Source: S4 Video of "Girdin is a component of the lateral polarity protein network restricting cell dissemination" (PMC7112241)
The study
The authors study the role of Girdin in epithelial polarity and tissue organisation, using Drosophila embryos and human Caco-2 colon carcinoma cells. In 3D culture, normal Caco-2 cells form hollow cysts, a single layer of cells around one lumen. GIRDIN is the human version of the protein.

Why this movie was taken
It is one of a set of time-lapse movies comparing control cysts (scrambled shRNA) with GIRDIN-knockdown cysts. This one shows a GIRDIN-knockdown cyst (shRNA delivered by lentivirus). Cells were grown in 3D in medium with 2% Geltrex for 7 days before filming, then imaged live at 37°C on a confocal microscope with a 20x objective. The single greyscale panel looks like transmitted light; no fluorescent marker is mentioned for this movie. One frame every 20 min for 26 h (79 frames). The clock, printed twice at top left (white and yellow), runs from 00:00 to 26:00, apparently hours:minutes. No scale bar is visible in the first and last frames.

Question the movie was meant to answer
How do the shape and organisation of a GIRDIN-knockdown cyst, and the behaviour of its cells, change or stay the same over 26 h?

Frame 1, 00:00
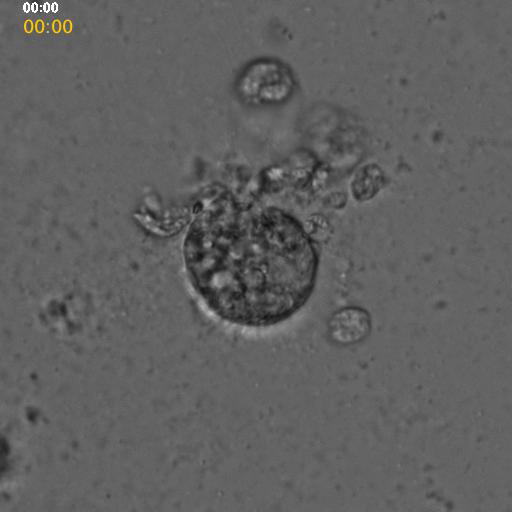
The system is a small epithelial organoid: Caco-2 cells whose GIRDIN has been depleted, after seven days in Geltrex-containing medium. Normally such cells face their basal side toward the matrix, seal to neighbours through E-cadherin and tight junctions, and pump fluid into one shared apical lumen. Junctions tied to contractile actomyosin hold the layer smooth and closed. Girdin is known from other work to bind actin, PAR3 and cadherin-catenin complexes (PMC5119889), so its loss could weaken polarity, cohesion or both. The movie tests whether the cyst keeps its form and its cells over 26 h.

At the start, the cells form a compact, rounded mass that still coheres along most of its border, where the outline is smooth and sharp. Its interior is crowded and granular, with several small pale spots, possibly vacuoles or small lumens, but no evident single cavity. The wild-type cyst filmed in the same way shows one large lumen inside an even, pale cell layer, so a lumen of that kind should be visible here; only a small or out-of-focus one could be hidden. Cohesion looks poorer along one side, where the outline is broken by clustered, irregular cells or fragments and a curved body joined by a narrow neck. Rounded cells or small clumps lie nearby. They may have detached from the cyst, or simply have been seeded there; one frame cannot distinguish these, nor show which are alive.

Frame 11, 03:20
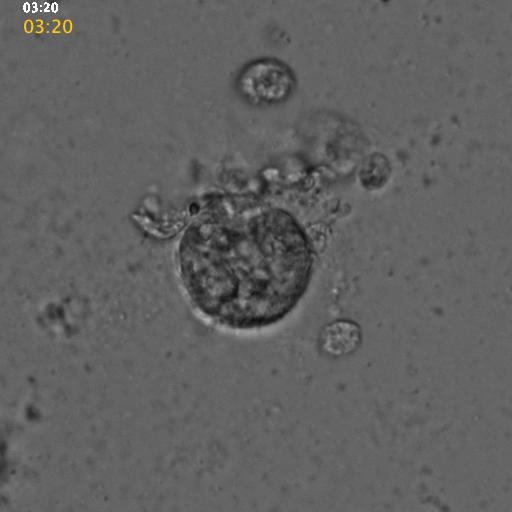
The cyst keeps its cohesion along the smooth border while its contents rearrange. That border stays closed and nearly the same size, so junctions and cortical tension there probably still hold. Inside, the largest pale spot persists for more than an hour and a half, then loses its distinct outline, and the granular pattern around it changes. Cells shifting within the mass, a vacuole or small lumen emptying, or movement out of focus could each explain this. No single cavity emerges.

On the irregular side, a paler, flattened cap becomes clearer above the dense mass, perhaps cells spreading or bulging out of it, though none is seen to separate completely. Beyond it, a free oval cell stays put until at least 02:40, then rounds up and moves outward by 03:20, while a small body beside it breaks up or leaves focus. Its movement is its own, because the isolated cell above and the rounded cell on the cyst's other side both hold their positions. A cell moving alone over so short a distance could be active, or could be released by the breaking body, and one view cannot tell which.

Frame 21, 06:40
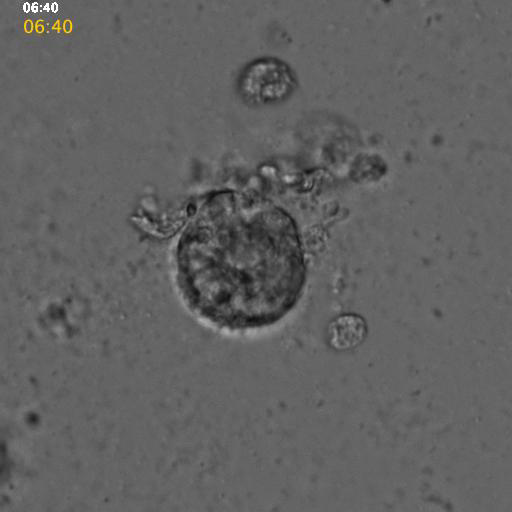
The cyst is holding together and smoothing over its irregular side rather than breaking apart. The cap there, which I suggested might be cells bulging out, instead becomes more continuous with the main mass: between about 05:00 and 05:40 its outer edge grows sharper and arches. The cyst narrows by about 4% but lengthens slightly toward the cap, so its outlined area hardly changes; it is reshaping, not yet contracting as a whole. Cortical actomyosin tension transmitted through remaining cell-cell contacts could do this, though a small rotation or focus shift might contribute. A pale, uneven gap still interrupts the border beside the cap, so sealing there looks incomplete.

Inside, several pale rounded domains with dark margins become clearer along one flank from 04:00 and shift, while the opposite half looks more uniform. They may be cells, vacuoles or small lumens; no single cavity forms.

No cell clearly leaves the cyst. The attached fragments barely move, suggesting inert debris. The free oval cell near them stays upright until about 06:00, then flattens and shifts slightly back toward the cluster by 06:40, so its earlier outward movement was not sustained.

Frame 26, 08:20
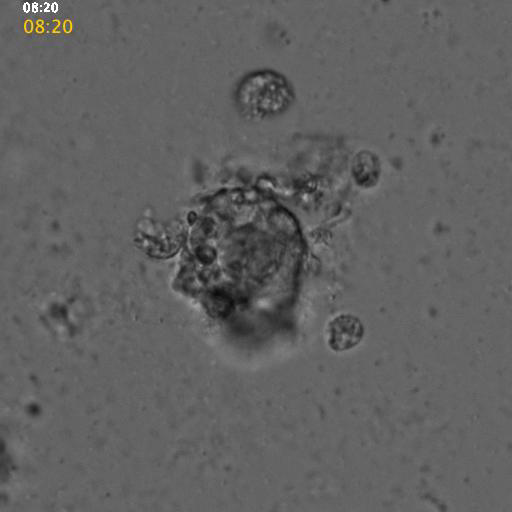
The cyst tightens and then loses its integrity abruptly. Its outlined area is steady until about 07:20, then falls by roughly a tenth by 08:00, as the cap is drawn into one continuous round rim, the pale domains fade and the interior becomes more uniform. A short, late contraction fits, though internal rotation or a focus change could contribute. Small irregularities then appear along the border opposite the cap. By 08:20 that wall has opened, leaving lumpy, rounded cells or vacuoles along one flank and a blurred mass protruding beyond the former edge, apparently out of the focal plane. A focus change alone is unlikely, because the neighbouring border stays sharp.

Failure within 20 min suggests mechanical rupture, probably when contraction or internal pressure exceeded what the cell contacts could bear; abrupt cell death is an alternative. My earlier reading of the smooth border as the secure side was wrong: smoothness may have reflected tension rather than strong junctions.

In the same step the isolated cell above shifts toward the cyst by about an eighth of the cyst's diameter, the free oval cell turns upright and the attached curved body becomes rounder, perhaps because the matrix recoiled or fluid moved.

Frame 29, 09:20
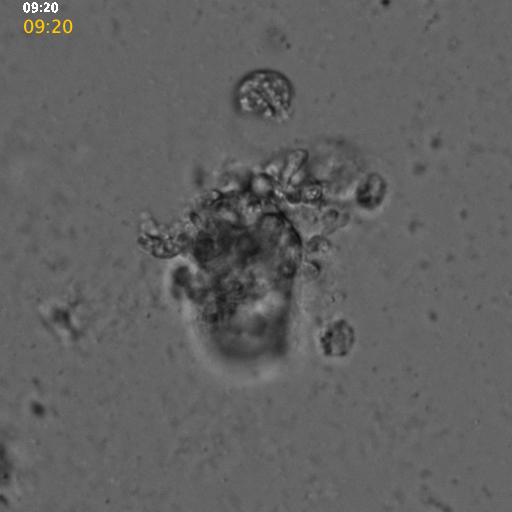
After the abrupt opening, the cyst goes on deforming more slowly, and its order is lost without the mass scattering. The protruding mass advances a little, broadens and takes a smooth, rounded edge, so its cells still seem to hold together. That makes a bulging or tilting lobe a real alternative to the rupture I favoured. The lumpy flank breaks up: one dark body projects beyond the edge, still apparently touching the cyst, while the cells beside it lose distinct outlines. The sharp border opposite persists only as a shorter arc, with small rounded bodies beside it.

At the cap side, club-shaped and rounded bodies become prominent by 09:00 and 09:20. They could be blebs, dying fragments or loosely attached cells; weakened adhesion or altered cortical actin would fit, but unlabelled frames cannot separate these. Some fragments I called inert are therefore changing shape or position.

The free oval cell moves back toward the cluster. The isolated cell above moves further inward at 08:40 and then comes about halfway back, which looks more like the surroundings yielding and recoiling around the damaged cyst than like steady migration.

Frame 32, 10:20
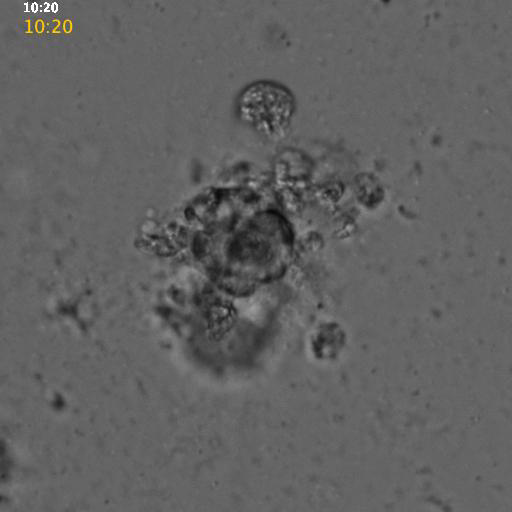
The damaged cyst is resolving into two parts: a compact cluster that rounds up, and a blurred lobe that probably lies at another depth. At 09:40 a sharp, scalloped edge appears where the cluster meets the lobe, and by 10:20 it curves into the surviving arc, enclosing a dark core in a paler rim. Cells that still adhere probably re-round under cortical tension, so my note that order was lost was too broad. The core could be overlapping cells or a filled lumen; a tilt bringing this edge into focus could also contribute. The lobe stays smooth but spreads and fades, without clearly separating.

At the broken flank, the dark body rounds up apart from the cyst at 09:40, then gives way to irregular fragments by 10:20, while a wrinkled, granular body sharpens beside it. Shedding and death of cells are plausible, but no marker shows this. The isolated cell above shifts toward the cyst, its granular end drawn out that way, perhaps by matrix pull or active protrusion.

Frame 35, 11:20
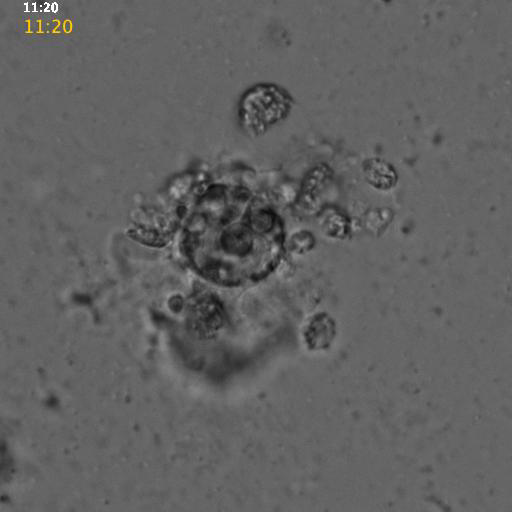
The surviving cluster closes into a smaller, rounder cyst. At 10:40 its outline is still oval and scalloped; by 11:00 it is nearly circular, and by 11:20 a thin, beaded dark rim bounds most of it. Cells that keep their contacts probably pull the border smooth through shared actomyosin tension, so GIRDIN depletion has not abolished cohesion here. The dark core I described resolves into a discrete round body amid paler regions, with a second by the rim and fine partitions between compartments. These could be cells within a partly filled lumen, or vacuoles; some sharpening may come from a focus shift.

The blurred lobe fades to a crescent, with a clearer gap between it and the cluster, suggesting separation, though a link at another depth could remain. At the broken flank, the wrinkled body becomes a compact granular clump beside a small dark sphere. On the cap side, crowded material resolves into separate granular, cell-sized bodies, and one moves outward, consistent with shedding or dying cells.

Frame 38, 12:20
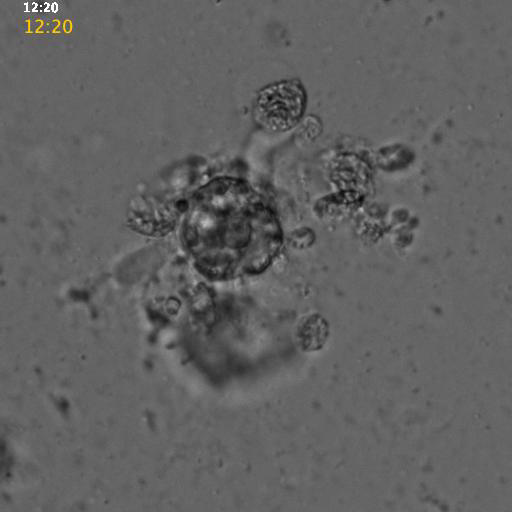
The re-formed cyst is now holding its shape while its surroundings stay unsettled. The beaded rim remains closed at much the same diameter, so the contacts sealing it can bear tension for at least another hour. The central body persists but blurs, and the second body by the rim loses its outline by 12:00; still no single cavity emerges.

On the cap side, a smooth dome swells at the edge by 11:40. By 12:00 a pale, thin-edged process has replaced it, and by 12:20 this reaches toward the isolated cell. It could be a large bleb, a protrusion from either partner or an out-of-focus cell. The isolated cell draws out a tail toward the cyst at 11:40, then rounds up by 12:00, favouring active shape change over matrix pull alone.

The neighbouring granular bodies shift away from the cyst: one becomes dark and lumpy, as a dying cell might, while a larger granular body appears beside it, perhaps from another depth. The blurred lobe darkens again, so its fading was weak evidence for separation.

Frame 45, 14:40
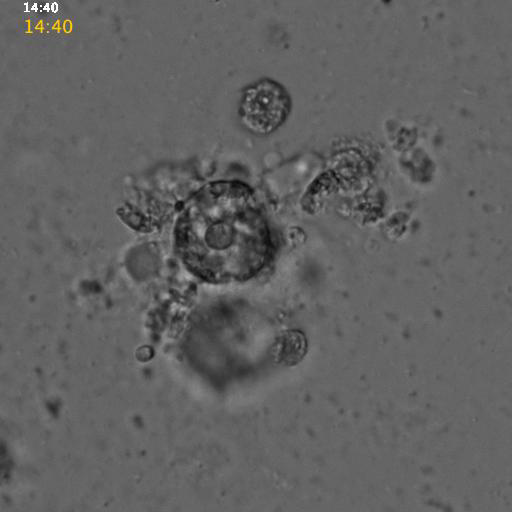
The re-formed cyst stays closed and round while a clear process at its shoulder and the loose cells around it keep changing. Its diameter is nearly constant and its rim becomes smoother, so the remaining contacts probably still share tension more than three hours after it re-formed. Inside, a bright pale spot lasts until 14:00 and then fades, while the central body sharpens into a near-perfect disc by 14:40. That shape suggests a rounded cell or a vacuole within the mass, though focus may contribute; no single cavity forms.

The process reaching toward the isolated cell is gone by 13:00, leaving that cell spherical, so it was no lasting contact. Small clear vesicles then lie beside the granular clump, a large, thin-walled bubble stands there at 13:20, and at 13:40 a free, blunt, clear finger rises from the cyst's shoulder, about 0.85 of the cyst's diameter long. From 14:00 a flat, tapered sheet leans from the shoulder onto the granular clump. Separate blebs could do this, but one clear, flexible process turning between positions is at least as likely; whether it belongs to a cyst cell or to a dying neighbour is not shown.

At the broken flank, cell-like bodies give way to granular fragments and a small sphere moves outward, whereas the neighbouring pale oval body rounds up. The blurred lobe persists.

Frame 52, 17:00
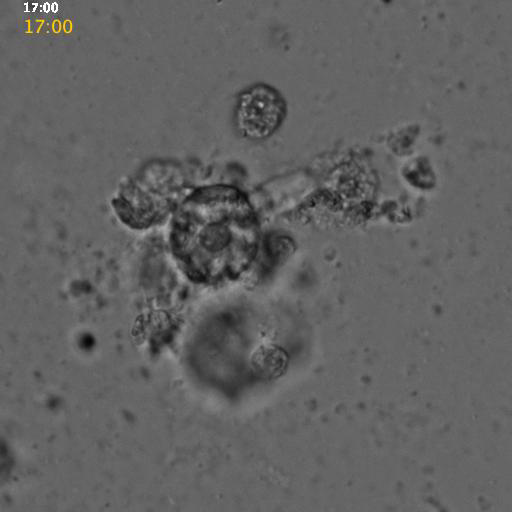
The re-formed cyst keeps a closed border but narrows, probably as cells at one flank lose their place in the layer. A dark crescent thickens along the side facing the small clear vesicle by 15:20. Between 15:20 and 16:20 a sharper rim forms inside it, leaving the cyst narrower, and by 17:00 the dark material bulges outward against the vesicle. Outward extrusion, with neighbours re-sealing behind, fits this best; a cell sliding in from another depth is the alternative. The steady diameter I noted earlier was therefore only a pause.

Inside, the central disc persists, so it is a stable cell or compartment, while a pale band opens beneath the dark cap, possibly fluid collecting locally. No single cavity forms.

At the broken flank, a granular body rounds up by 15:20, then turns ragged by 17:00, as a dying cell might. The elongated body beside the flat sheet also breaks into granules. A granular round body shifts gradually across the blurred lobe, by crawling or passive drift.

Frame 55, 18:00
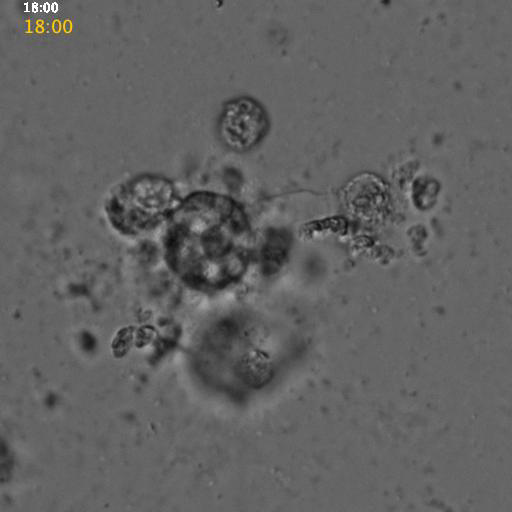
The cyst appears to be completing the extrusion I suggested while still closing its border. The dark material on that flank stays broad and blurred against it until 17:40, then stands out at 18:00 as a compact body with a narrow pale gap and perhaps a small remaining bridge; the vesicle beside it is no longer visible. The cyst becomes rounder, so the remaining contacts probably still share tension. Its pale band gives way to scattered spots and the central disc blurs, with no single cavity forming.

Beside it, the flat sheet takes the form of a clear, thin-walled dome on the shoulder by 17:20–17:40. At 18:00 only a thin line from the shoulder to the granular cell is left. That line may be one wall of the same clear process, turned or partly out of focus, so a collapsing bleb is only one reading. In the same step the isolated cell shifts toward the cyst while granular cells move away. Distant debris stays put, so local matrix or fluid movement is likely. One granular cell has rounded up out of the debris, while the ragged body at the broken flank splits into small rounded pieces, as a dying cell might.

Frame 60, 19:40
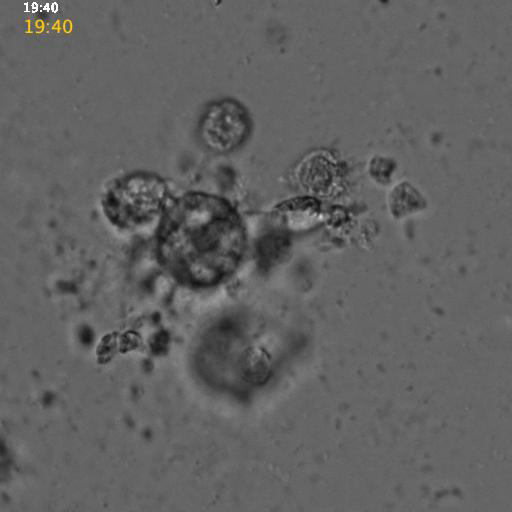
The cyst keeps its closed, round border while a clear process on its shoulder swings between directions. The body it seemed to extrude stays beside it in blurred contact, so full detachment remains unproven, but no new breach opens in the rim. Inside, the dark core persists among shifting pale spots, still without a single cavity.

A blunt, clear tip shows beside the extruded body at 18:20, and at 18:40 a clear finger nearly as long as the cyst is wide points outward under the dark elongated cell. At 19:00 it leans toward the granular cell, and at 19:20 two thin parallel lines run outward and meet at their far end, as the two walls of the same finger would. By 19:40 it lies under the elongated cell as a pale sheet. Similar length and width in changing directions suggest one lasting process that pivots, moved by its own cell or by its surroundings. Ordinary blebs expand within about 30 s and retract within a couple of minutes (PMC4632591), so a classic bleb cycle alone explains this less well.

The granular cells spring back toward the cyst by 18:20, reversing their outward jump, and at 19:40 the cyst, isolated cell and nearby bodies shift together while distant debris stays put. Local strain in soft matrix fits better than each cell migrating. At the broken flank, a dark rounded piece separates from the cluster, consistent with continuing fragmentation.

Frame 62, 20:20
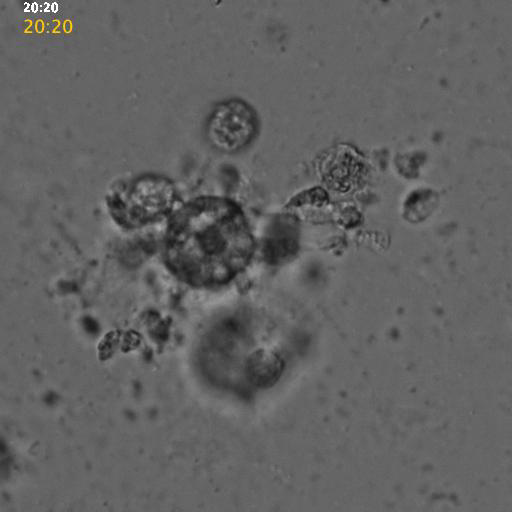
The cyst keeps its closed, round form while the clear process on its shoulder again changes direction. At 20:00 a bright, blunt piece of it stands above the elongated cell, with a thin line running back to the cyst border, and the cyst has shifted slightly that way. By 20:20 the bright piece and the line are gone, and a faint pale band extends outward below the elongated cell instead. The line is therefore more likely the process's edge than a tether spun by the neighbouring cell, and its loss need not mean a break. That cell has shortened into a teardrop, by contraction or by turning. The isolated cell and granular bodies shift the same way as the cyst, so shared matrix strain probably contributes.

Inside the cyst, the dark core contracts to a compact disc among pale spots, still without a single cavity. The body apparently extruded broadens and remains in blurred contact, so separation is not advancing.

The cell over the blurred lobe becomes rounder and clearer, and the outermost angular cell turns smooth and oval; cortical contraction, swelling or rotation could explain both. The rounded body attached to the cyst's other flank becomes notched and two-part, perhaps as its cells rearrange.

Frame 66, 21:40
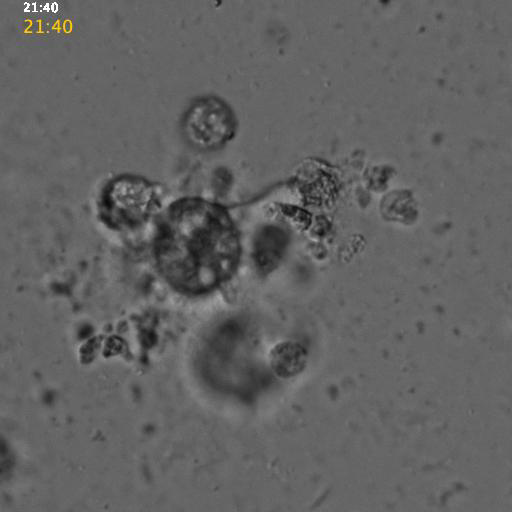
The clear process on the cyst's shoulder keeps turning from one neighbour to the other, so the cyst is not being rejoined by separate tethers. At 20:40 it leans to the granular cell, with one dark wall and a pale interior. At 21:00 its closed, blunt tip is plain: it curves from the shoulder around the extruded body and ends below the elongated cell. At 21:20 its upper wall passes the elongated cell, and by 21:40 it points to the granular cell again. The thin lines I read as a tether are its walls. Its length stays close to the cyst's diameter, which favours pivoting over repeated growth; whether its cell drives this or the surroundings push it is unknown.

The cyst border looks angular at 21:20, then rounds up as the cyst shifts away from these cells at 21:40. The isolated cell and granular bodies shift the same way while distant debris stays put, so matrix strain probably carries them together. The cell over the blurred lobe had moved oppositely by 21:00, favouring independent motion.

The apparently extruded body becomes a teardrop behind a clearer gap, so separation is advancing after all. Inside the cyst, the core turns irregular without a single cavity forming, while the rounded body on its other flank loses its notch.

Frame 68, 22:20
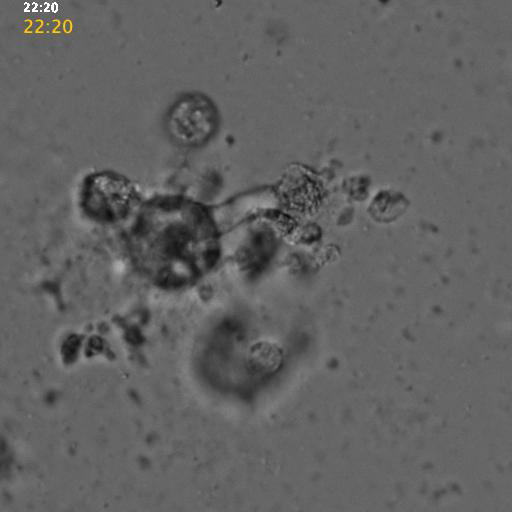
The cyst and its neighbours are carried sideways together while the border loses its even, rounded form. Little moves until 22:00; by 22:20 the cyst has shifted by about a quarter of its diameter, and the isolated cell, granular cells and nearby fragments have shifted the same way, although the blurred lobe and distant debris stay put. Local matrix strain or fluid flow still fits best. The stationary lobe suggests it is mechanically separate from the cyst. The cell over the lobe now moves with the group, weakening the independent motion I proposed.

Two dark lines with a pale space between them now run out from the cyst, one from the shoulder toward the granular cell and one from the flank toward the spindle-shaped, elongated cell. They fit the two walls of the clear process seen side-on, lying between these neighbours. Two separate cell protrusions or stretched matrix fibres cannot be excluded, but would have to appear together by chance.

The cyst's flank near the process breaks into dark segments with pale gaps, and the opposite edge turns ragged. Weakening contacts under strain would fit, but a tilt could also do this. No single cavity forms. A faint connection reappears beside the apparently extruded body, leaving its separation uncertain.

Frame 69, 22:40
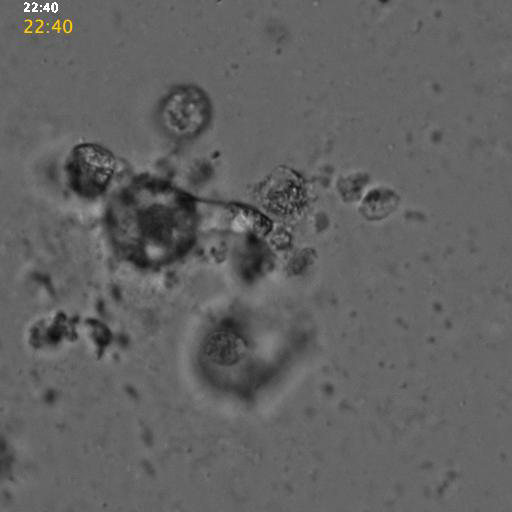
The cyst is carried further from its neighbours, while its clear process now lies along the spindle cell. Because the cyst moves away from that cell, the cell's pull cannot be driving the shift; matrix strain or flow from elsewhere is more likely. In 40 min the cyst has moved almost half its own diameter. The displacement is largest at the cyst and the cell over the blurred lobe and smaller in the isolated and outermost cells, and the lobe itself stays put, so this is local deformation rather than field drift.

The dark line that led toward the granular cell now passes from the shoulder to the spindle cell, with a broad pale area below it, as the process's upper wall and clear interior would look after turning. The shoulder is drawn to a point where that wall begins, so the process is firmly rooted in the cyst or in a cell on it. The granular cell looks ragged, but it has had an uneven edge for hours, so this says little about retraction or dying.

The cyst's pale-gapped flank closes into a darker, lumpy border, which weakens my suggestion of failing contacts. The core persists without a single cavity. The attached body rounds up on a narrower connection, while the apparently extruded body lags behind the cyst, supporting its separation.

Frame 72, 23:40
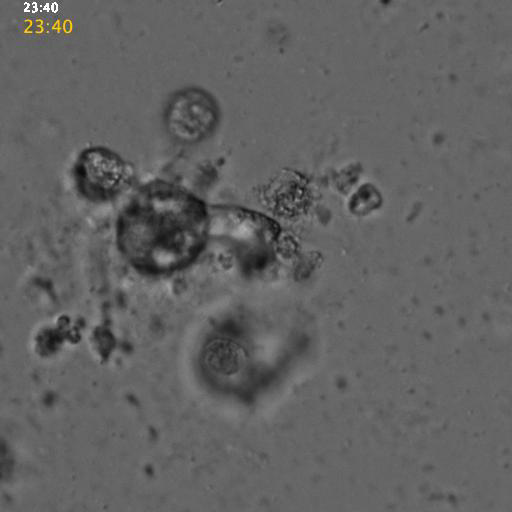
The cyst recoils a little toward its neighbours and evens out its border, so its cells still cohere after being displaced. It regains only about a fifth of the distance covered since 22:00, and its size does not change. Its lumpy border becomes a smoother, nearly continuous dark rim by 23:40, probably through shared cortical tension, though focus may help. The core turns irregular among persistent pale spots, without a single cavity.

The clear process stays between the cyst and its neighbours. At 23:00 its two walls enclose a pale, round-ended interior directed to the granular cell. By 23:20 it looks shorter, and by 23:40 it lies as one arched, pale sheet beneath the spindle cell. It turns or tilts, so no contact with either neighbour is shown to carry force. The isolated cell and attached body move the same way as the cyst, which makes matrix recoil the simplest cause of the return.

The outermost oval cell moves inward and becomes smaller and angular, by contraction, dying or turning. At the broken flank, small rounded bodies become distinct beside a darker clump, consistent with fragmentation.

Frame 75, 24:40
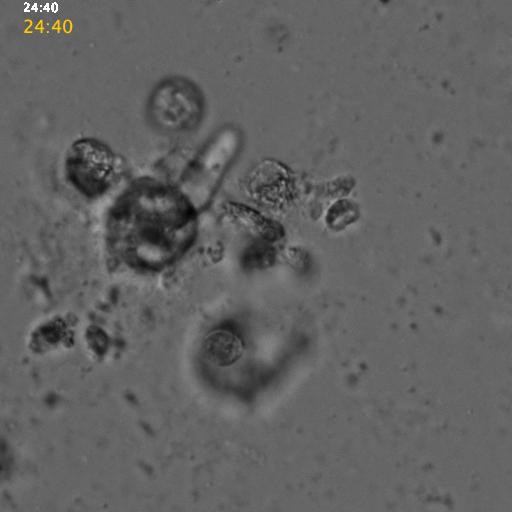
The cyst's clear process now swings free of its neighbours and shows its whole form. At 24:00 it still lies beneath the spindle cell. By 24:20 it stands away from it as a smooth, pale finger projecting from the same shoulder, and by 24:40 it has turned further outward, thin-edged, with a dark wall running down to the cyst. Measured from the shoulder it is about 0.8 to 0.95 of the cyst's diameter, much as the finger and curved process were at 13:40 and 18:40. The process therefore probably persisted, rooted on the cyst, rather than growing out anew. Its clear contents suit a membrane swelling or a process poor in organelles; neither its cell of origin nor whether that cell is alive can be confirmed.

The cyst stays coherent, though its rim opposite the shoulder softens and a faint pointed flap appears there, perhaps a cell edge spreading or loosening. The core sharpens briefly into a disc, then blurs, without a single cavity.

The isolated and granular cells shift the same way as the cyst while the spindle cell hardly moves, so matrix strain is still the likeliest carrier. The cell over the lobe keeps its place and becomes smoothly round.

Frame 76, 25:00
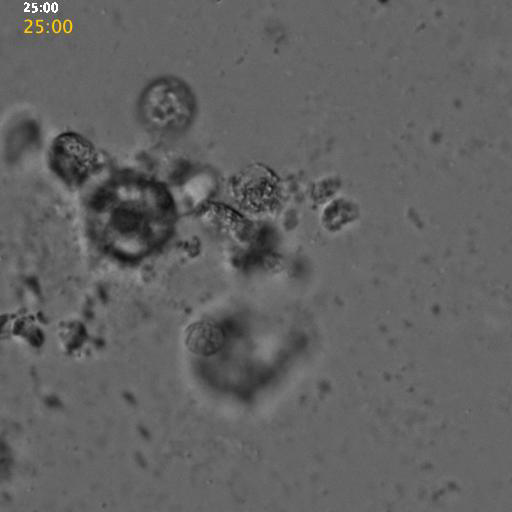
The cyst's clear process suddenly looks short, probably because it has tilted. The long finger at the shoulder appears within 20 min as a small, clear, rounded dome of much the same width. A finger pointing toward or away from the viewer would look like this; true retraction is the alternative, and one view cannot separate them. A thin dark strand runs from the spindle cell to the cyst's flank. It may be a real contact or the end of the cell lying against the base of the process.

The cyst, attached body, granular and spindle cells, broken-flank fragments and cell over the lobe shift the same way, away from the outermost cell, which moves little. The lobe and distant debris stay put, so local matrix strain or flow still fits. A blurred body newly appears on the side they move toward, perhaps carried in or arriving from another depth.

The cyst remains closed and round. Its core becomes a broader dark disc ringed by pale spots, without a single cavity, and the pointed flap disappears, so it was no lasting loosening.

